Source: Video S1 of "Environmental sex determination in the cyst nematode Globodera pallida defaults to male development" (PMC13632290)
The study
The authors ask how the sex of this plant-parasitic nematode is decided. They grow potato cuttings (susceptible variety Desirée) in vitro on Gamborg B5 medium with different sucrose concentrations, inoculate each 14-day-old cutting with 100 surface-sterilised second-stage juveniles, score adult males and females, and sequence RNA from early infection sites.

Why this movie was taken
It illustrates development after infection by following one site on a living root over weeks. It is a single-panel stop-motion series of colour photographs taken through a binocular microscope, with contrast and clarity enhanced for display. There is no stain or fluorescent marker, so colours are those of the root, animal and medium. The root runs horizontally across the frame. Days post inoculation (dpi) are printed at lower left, from 1 to 31 dpi; scale bar 0.2 mm. The sucrose concentration for this root is not stated, and the exact interval between pictures is not given.

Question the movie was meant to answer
How do the appearance, size and position of a nematode at an infection site change over the first month after inoculation, and is any other nematode seen there?

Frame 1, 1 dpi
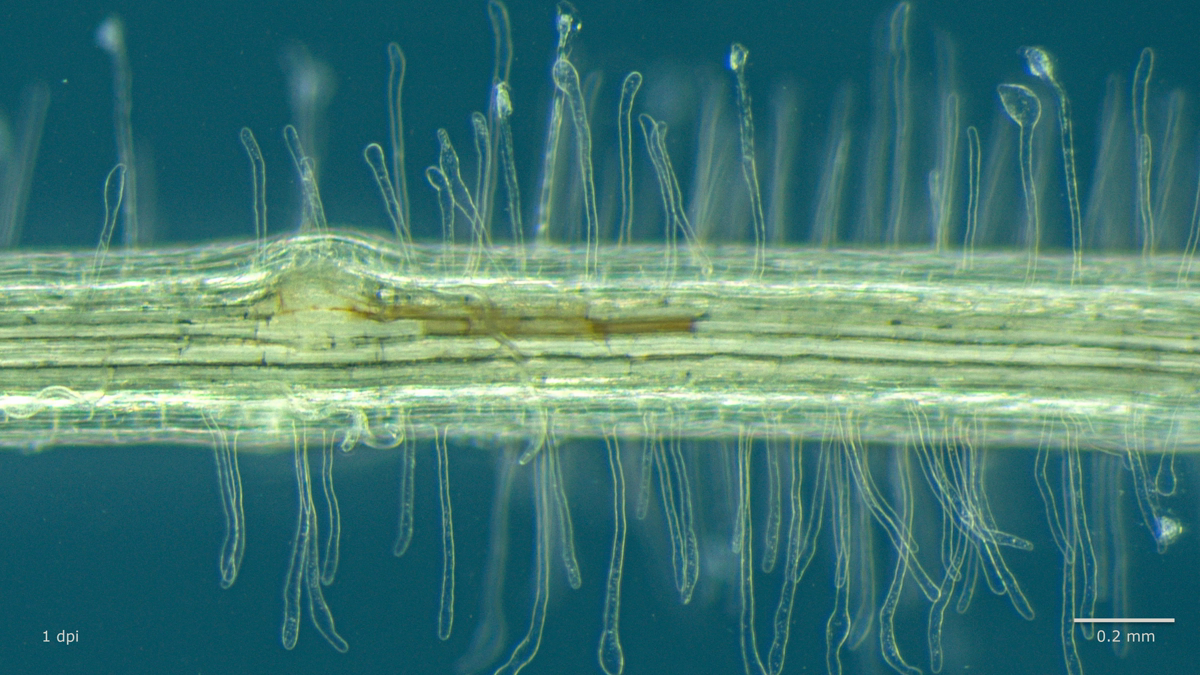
The system is a potato root attacked by *Globodera pallida*, a parasite that depends on living host cells. Normally a second-stage juvenile cuts through cortical cells with its stylet, settles beside the vascular cylinder, and secretes effectors that reprogramme a chosen cell. That cell fuses with its neighbours into a syncytium, the nematode's only food source. Once feeding, the juvenile loses mobility and moults through J3 and J4; females swell and stay attached, while males regain a worm shape and leave. In cyst nematodes, sex has long been linked to how well the syncytium feeds the juvenile, which is why the study varies sucrose.

At 1 dpi juveniles are still arriving. A slender worm about 0.4 mm long and 0.02 mm wide, the size of a second-stage juvenile of this species (PMC7920306), lies obliquely across the cell files, so it must be on the surface. Its blunt end, with a short bright rod inside that is probably the stylet, points away from the root. A second thin, looped body at the opposite flank from the bulge is probably another juvenile.

The host is already injured: a brown streak over 0.5 mm long follows the cortical files, probably oxidised phenolics in cells damaged by a juvenile that entered earlier. It leads to a pale, dome-like bulge that may be a lateral root primordium or early local swelling. I cannot resolve a nematode inside the root, and neither a syncytium nor any animal's sex can be judged yet.

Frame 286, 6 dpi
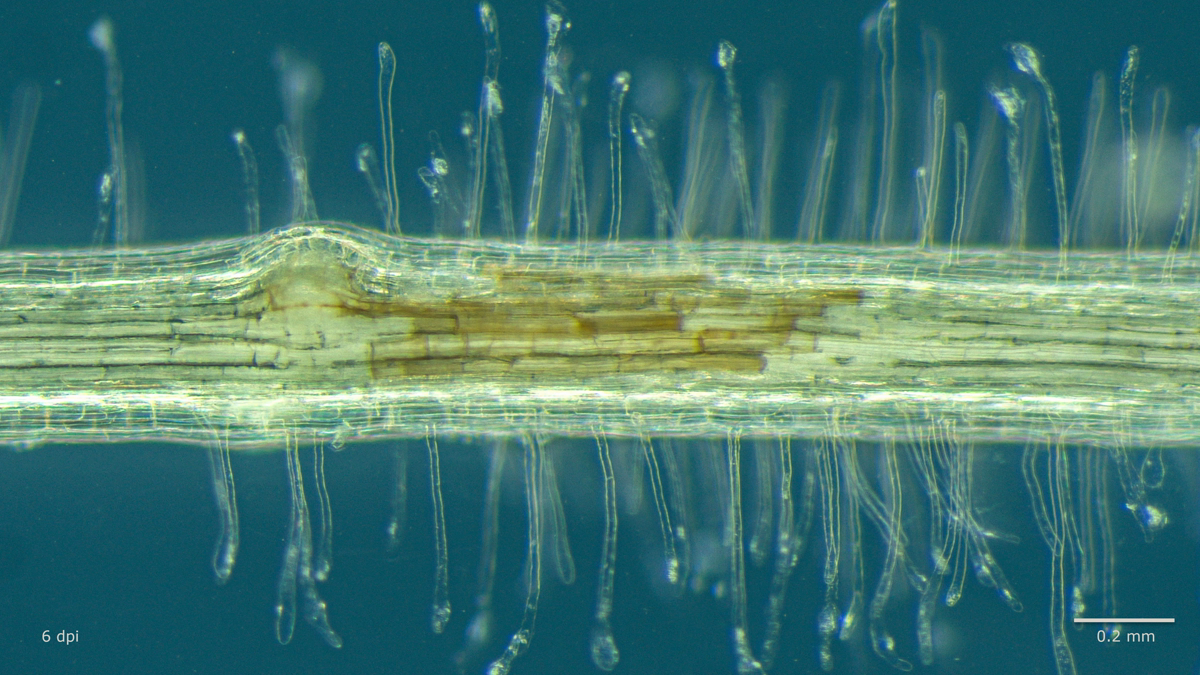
The host's damage response spread quickly and then nearly stopped, while the juveniles outside the root came and went. Between 1 and 2 dpi, browning expanded from one streak to several neighbouring cortical files, reaching about 1 mm along the root. Another file near the upper flank browned by 3 dpi, and to 6 dpi the patch mainly deepened in tone. The brown areas end sharply at cell walls, so individual cells are responding, probably by oxidising phenolics after stylet puncture or by dying. This early burst would fit a juvenile that cut through the cortex and then settled, although delayed browning of cells injured before 1 dpi, or more than one juvenile, could look the same.

Both surface juveniles have left their places by 2 dpi. A similar thin, curled body then lies on healthy-looking root about 1 mm beyond the first worm's place, and it too is gone by 3 dpi. The root is therefore probably visited by several mobile juveniles, but I cannot tell whether any of these entered or is the one that injured the brown files.

The bulge is slightly more domed but no root has emerged, so an actively growing lateral root now seems less likely. Many root hairs now hold clumped contents, probably from ageing. I cannot resolve a nematode inside the root, and a syncytium, if present, would lie hidden deeper, near the vascular tissue.

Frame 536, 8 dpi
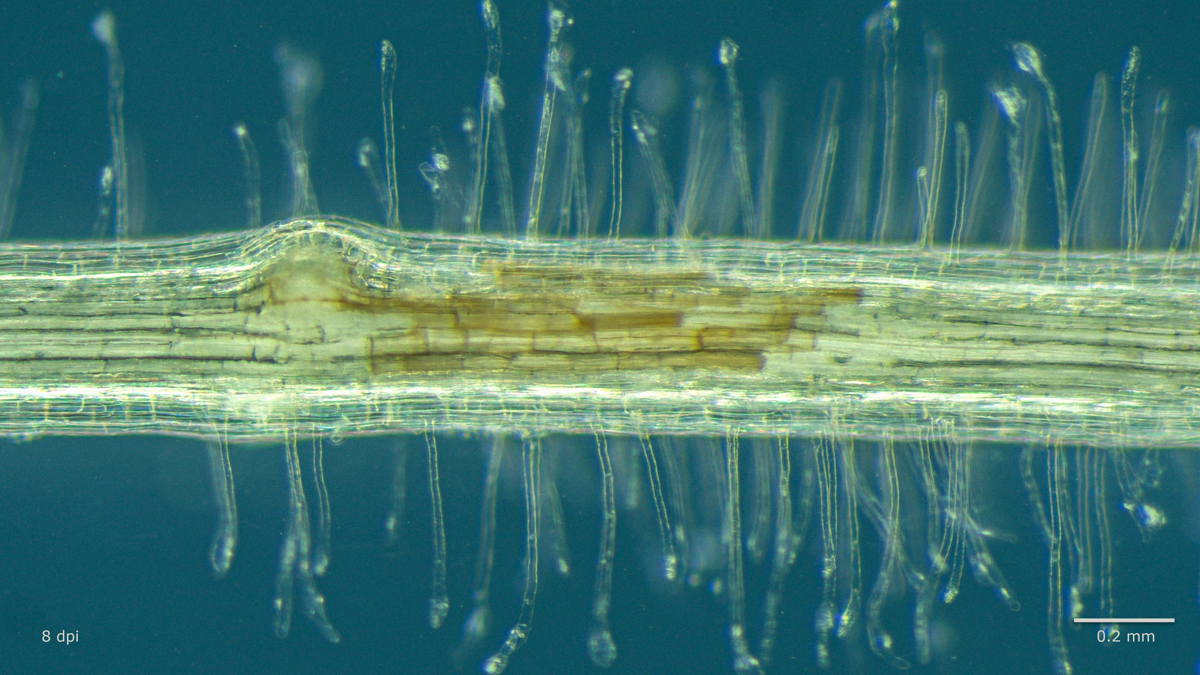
The infection site shows no clear change between 6 and 8 dpi, so the host's visible damage response has stopped spreading. The same cortical files remain brown, with the same sharp ends at cell walls and no newly browned neighbours. That argues against a juvenile still cutting through the cortex in view, because fresh stylet damage would probably have left new brown cells. The brown files look slightly paler and their cross-walls clearer, but a small shift in focus or lighting could explain that.

In other cyst nematode infections, a successful juvenile at this age is sedentary, feeding from an expanding syncytium and nearing or passing its moult to J3. This quiet surface fits such hidden feeding, but equally a juvenile that died or left. The root has not measurably thickened, and the bulge has neither grown nor opened, further weakening the idea of an active lateral root. I still cannot resolve a nematode inside the root, and none remains visible on its surface, so the outcome is unreadable.

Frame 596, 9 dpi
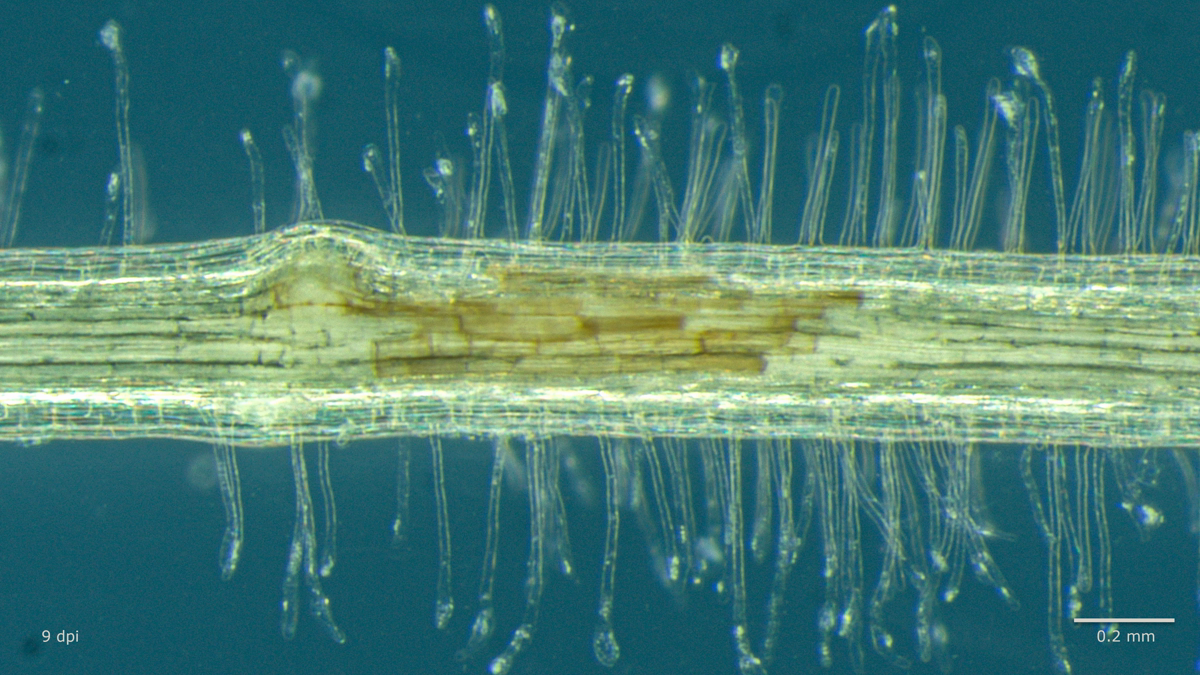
Something inside the root has begun to swell, probably the feeding nematode coming into view for the first time. Among the browned files a pale, smooth lens about 0.05 mm wide now has a rounded end, and the brown border on its inner side bows about 0.012 mm into the next file, where a straight wall ran from 3 to 8 dpi. An invading juvenile is only about 0.02 mm wide (PMC7920306), so an animal of this girth would already have fed, presumably from a syncytium that remains hidden. A swollen host cell is the main alternative, and the focus also moved, sharpening more root hairs, so part of the clearer outline may come from that.

The change is very local. The brown files end at the same cross-walls, no neighbouring cell has newly browned, and the bulge and root width stay the same. The distance from the bulge to the far end of the brown patch is also unchanged, so this stretch of root has finished elongating. The swelling must therefore be making room by pressing on its immediate neighbours. Neither stage nor sex can be read from it yet.

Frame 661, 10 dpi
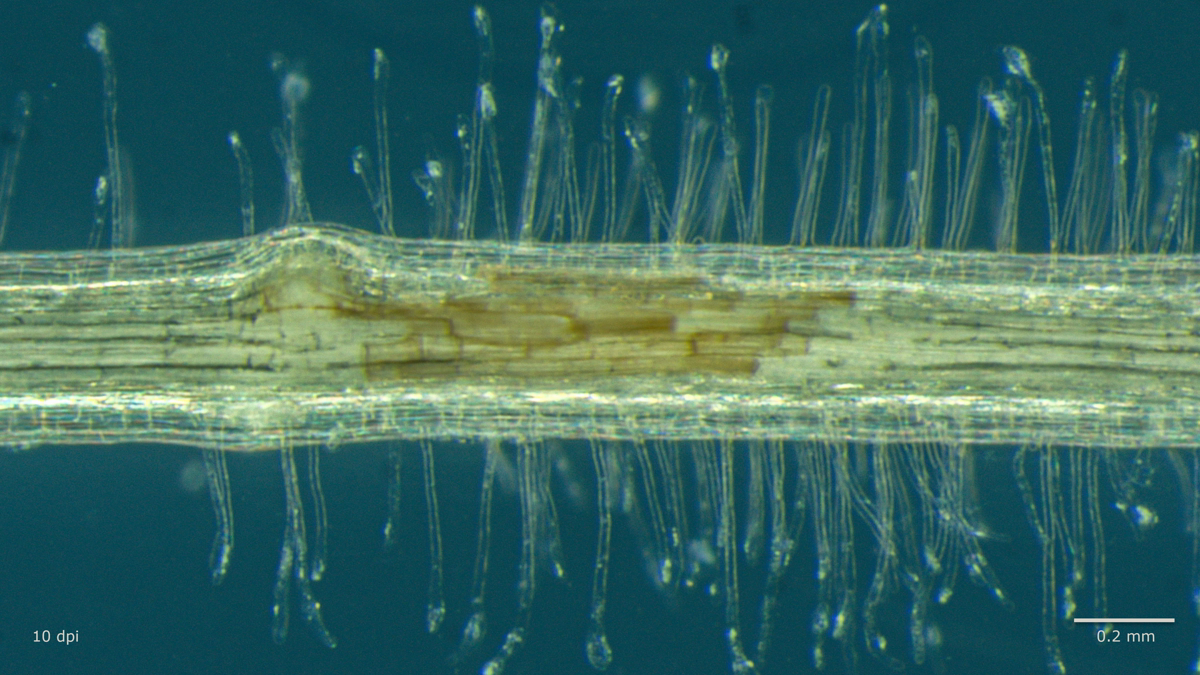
The swelling body is still growing, which makes a living, feeding nematode the likeliest reading. Between 9 and 10 dpi its borders move apart on both sides, so the pale lens widens from about 0.05 to 0.06 mm and now shows at least 0.26 mm of length. Brown material lines its edges as a thin rim, probably the walls of damaged cells being pushed aside. The cell file next to it is narrowed, while the root's outer width does not change, so the animal is making room by compressing cortex. The picture is darker, so the duller brown does not show further oxidation, but dimming would not move the borders.

The surrounding injury looks contained. The brown files end at the same cross-walls, pale cells beside them stay pale, and there is no sign of spreading necrosis or rot. That would suit a susceptible host such as Desirée, in which a juvenile can keep living tissue around its feeding site. A syncytium is not visible, but continued growth argues that one is working.

I cannot see a head, stylet or cuticle in the outline, so a swollen host cell is not fully excluded, and stage and sex remain open.

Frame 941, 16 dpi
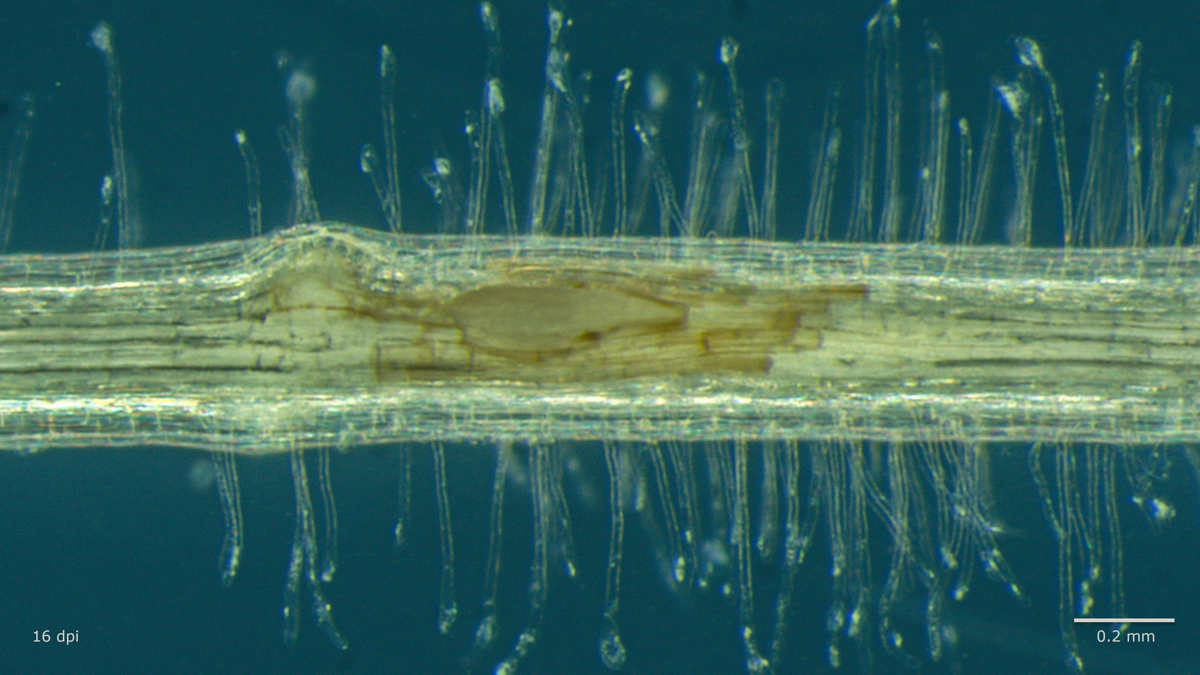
The infection has succeeded: the swelling body among the browned files is now clearly a nematode. It kept widening, from about 0.06 mm at 10 dpi to 0.08 mm at 13 dpi and 0.085 mm at 14 dpi, and then gained about half again by 16 dpi, when it has a smooth, spindle-like outline about 0.48 mm long and 0.13–0.14 mm wide. An invading juvenile of this species is similarly long but only about 0.02 mm wide (PMC7920306), so growth has been mainly in girth. That requires steady nutrition, so a working syncytium is probably feeding it, though it remains hidden.

The brown cell at the tapering end pales in a wedge by 13–14 dpi, just where the narrow part of the body lies by 16 dpi, so that part was probably already pushing into it. The animal bows the adjacent files around itself, while root width barely changes, so cortical cells are being compressed or displaced.

The faster step after 14 dpi could accompany a moult, but no shed cuticle is visible. The body fits a late J3 or early J4; in related *G. rostochiensis* on Desirée, J3 were found at 14–18 days and J4 at 18–23 days (PMC8039988). Because developing males also thicken before becoming wormlike again, its sex remains open.

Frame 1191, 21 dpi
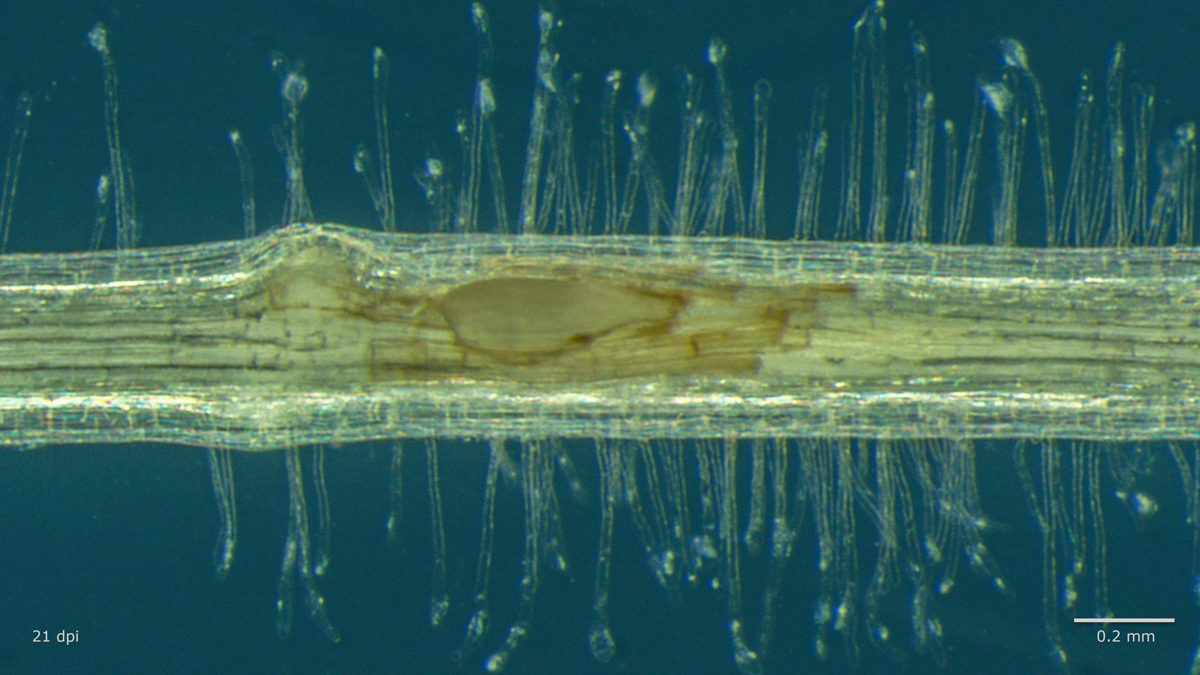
The nematode's growth has nearly stopped. After a slight broadening by 17 dpi, from about 0.14 to 0.15 mm wide, its body keeps almost the same smooth, flask-like outline through 21 dpi, still about 0.47 mm long. It also stays at the same place relative to the bulge and browned files, so it has not migrated. The neighbouring cells show no further clear displacement.

A female with a productive syncytium would be expected to keep swelling and eventually push through the cortex, so this plateau shifts the odds toward a male. In cyst nematodes, males stop feeding around the end of J3 and rebuild a long, slender body inside the retained juvenile cuticle, with little outward growth. That could be happening here, but I cannot resolve a coiled worm within the outline. A moulting pause, a poorly fed female or a dead juvenile could also look this static, so the sex remains unproven.

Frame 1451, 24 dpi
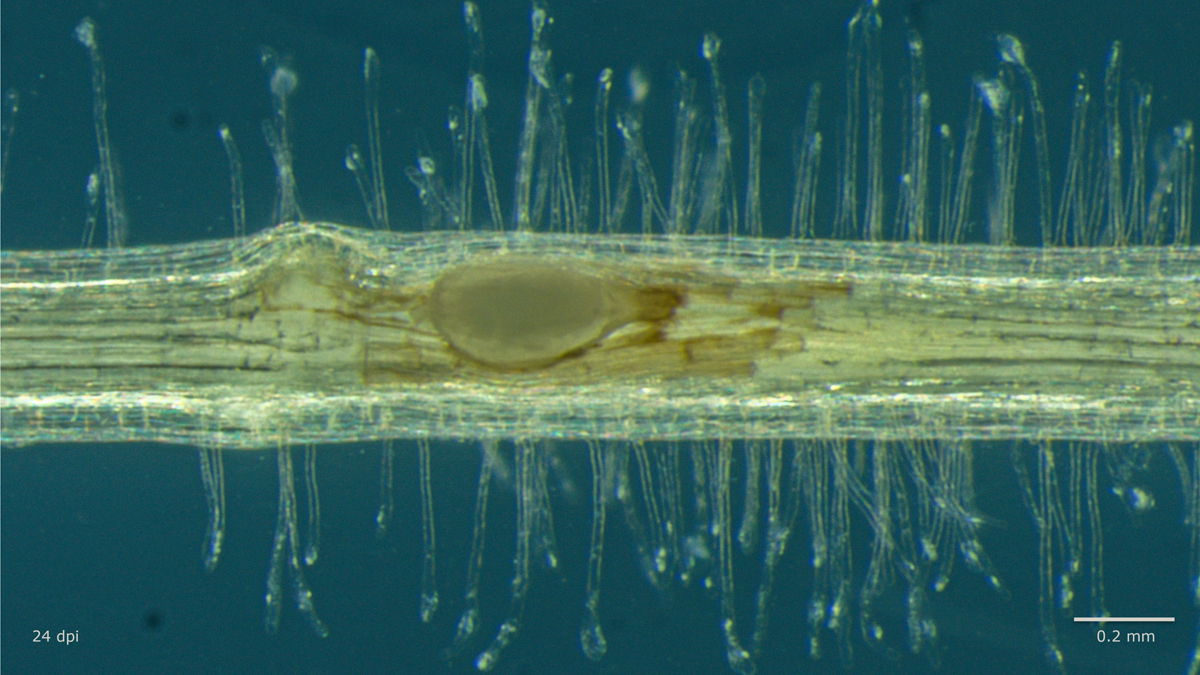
The nematode has resumed growing, and its shape now favours a female, so my earlier lean toward a male was probably wrong. Its body widens at a nearly even pace, from about 0.15 mm at 21 dpi to 0.17, 0.19 and 0.21 mm at 22, 23 and 24 dpi, with little added length. Growth therefore restarted within a day of the plateau. The broad end rounds out while the opposite end stays drawn into a narrow neck among the browned cells, probably with the head there, still attached to a hidden syncytium.

Renewed swelling argues strongly against a dead juvenile or a male remodelling inside a fixed cuticle. The earlier plateau could have been a moulting pause. A translucent collar now lies between the rounded body and its neck, and a small pale peak remains behind the rear; both could be loosened cuticle, but a space opened in torn tissue would look similar. The interior looks denser inside a paler rim, perhaps reflecting intestinal reserves and growing reproductive tissue.

The expanding body presses toward the neighbouring cell files, but the root has barely thickened and the body has not clearly broken through its surface. No second nematode is visible.

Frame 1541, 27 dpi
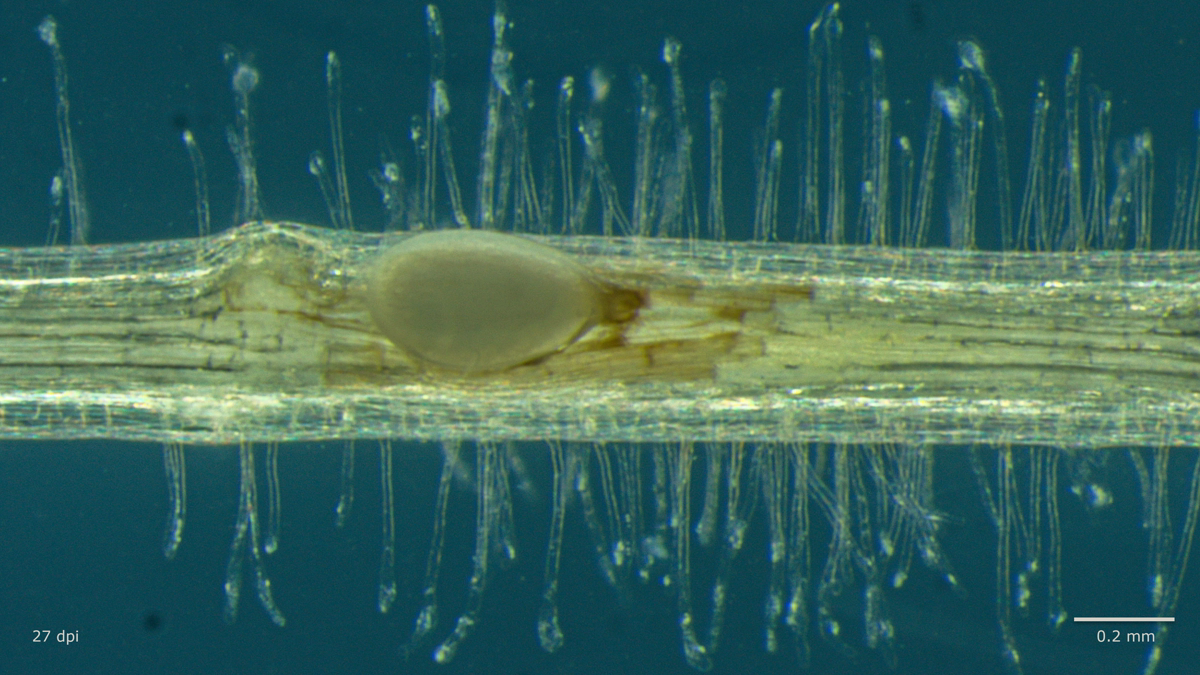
The nematode is now swelling as a female would, strengthening the reading at 24 dpi. Between 24 and 27 dpi its body widens from about 0.21 to 0.28 mm and lengthens from roughly 0.38 to 0.46 mm, excluding the neck, so its volume has about doubled. That demands heavy food intake, so the unseen syncytium is probably still productive. With no picture between these days, I cannot say whether growth was steady or followed a moult.

The neck stays fixed among the same browned cells, while the rear extends toward the bulge and the flank expands outward. The body now hides outer cell files that lay beside it and reaches the root's edge, so it has probably split the cortex and epidermis, exposing its rear to mates. In cyst nematodes, that exposure lets males reach the female.

The pale, evenly opaque body fits a late J4 or young adult female, but I cannot see a vulva or eggs. No male or second nematode is visible.

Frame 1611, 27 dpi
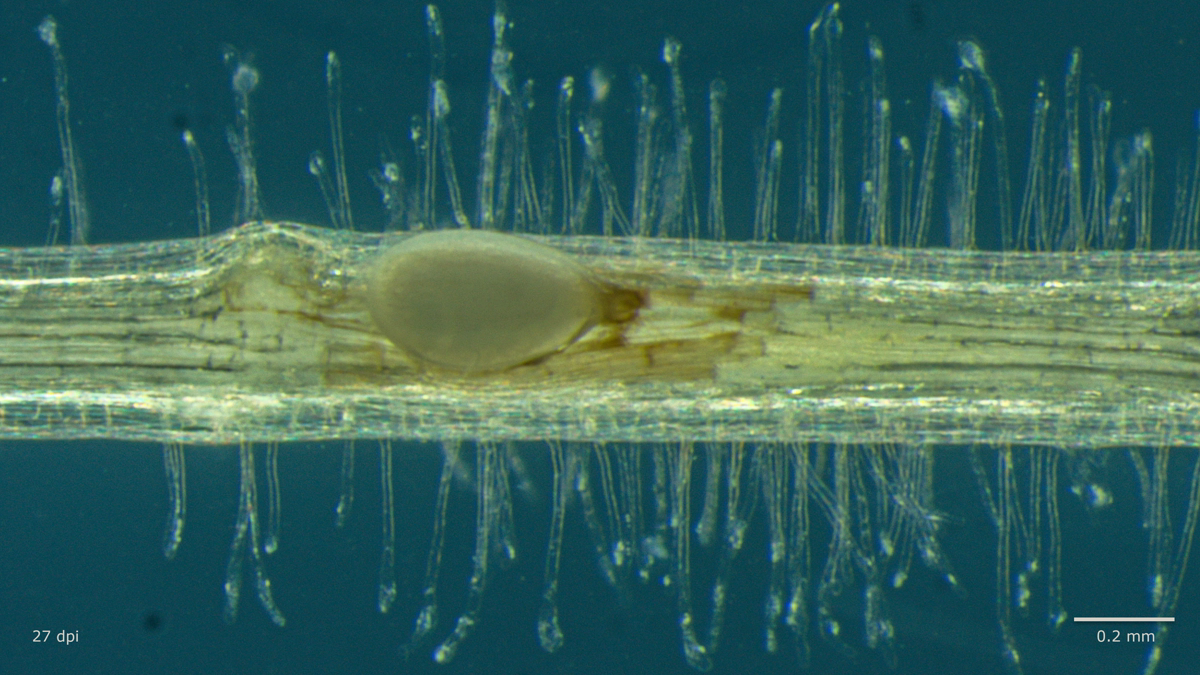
The nematode and root show no change here, and both views carry the same 27 dpi label and match down to the root-hair tips, so this is almost certainly one photograph held on screen. It therefore says nothing about whether the female-like animal is still growing, and its stillness should not be read as a second plateau or a moulting pause.

The held view does show how the parasite sits in its host. Its smooth, swollen body tapers to a neck where the browning is darkest, while the root beyond the injured files remains pale and intact. Damage thus stays local around the presumed head end. That would suit a parasite feeding from living tissue deeper in the root, although the syncytium itself cannot be seen. No male or other nematode is visible at the exposed body.

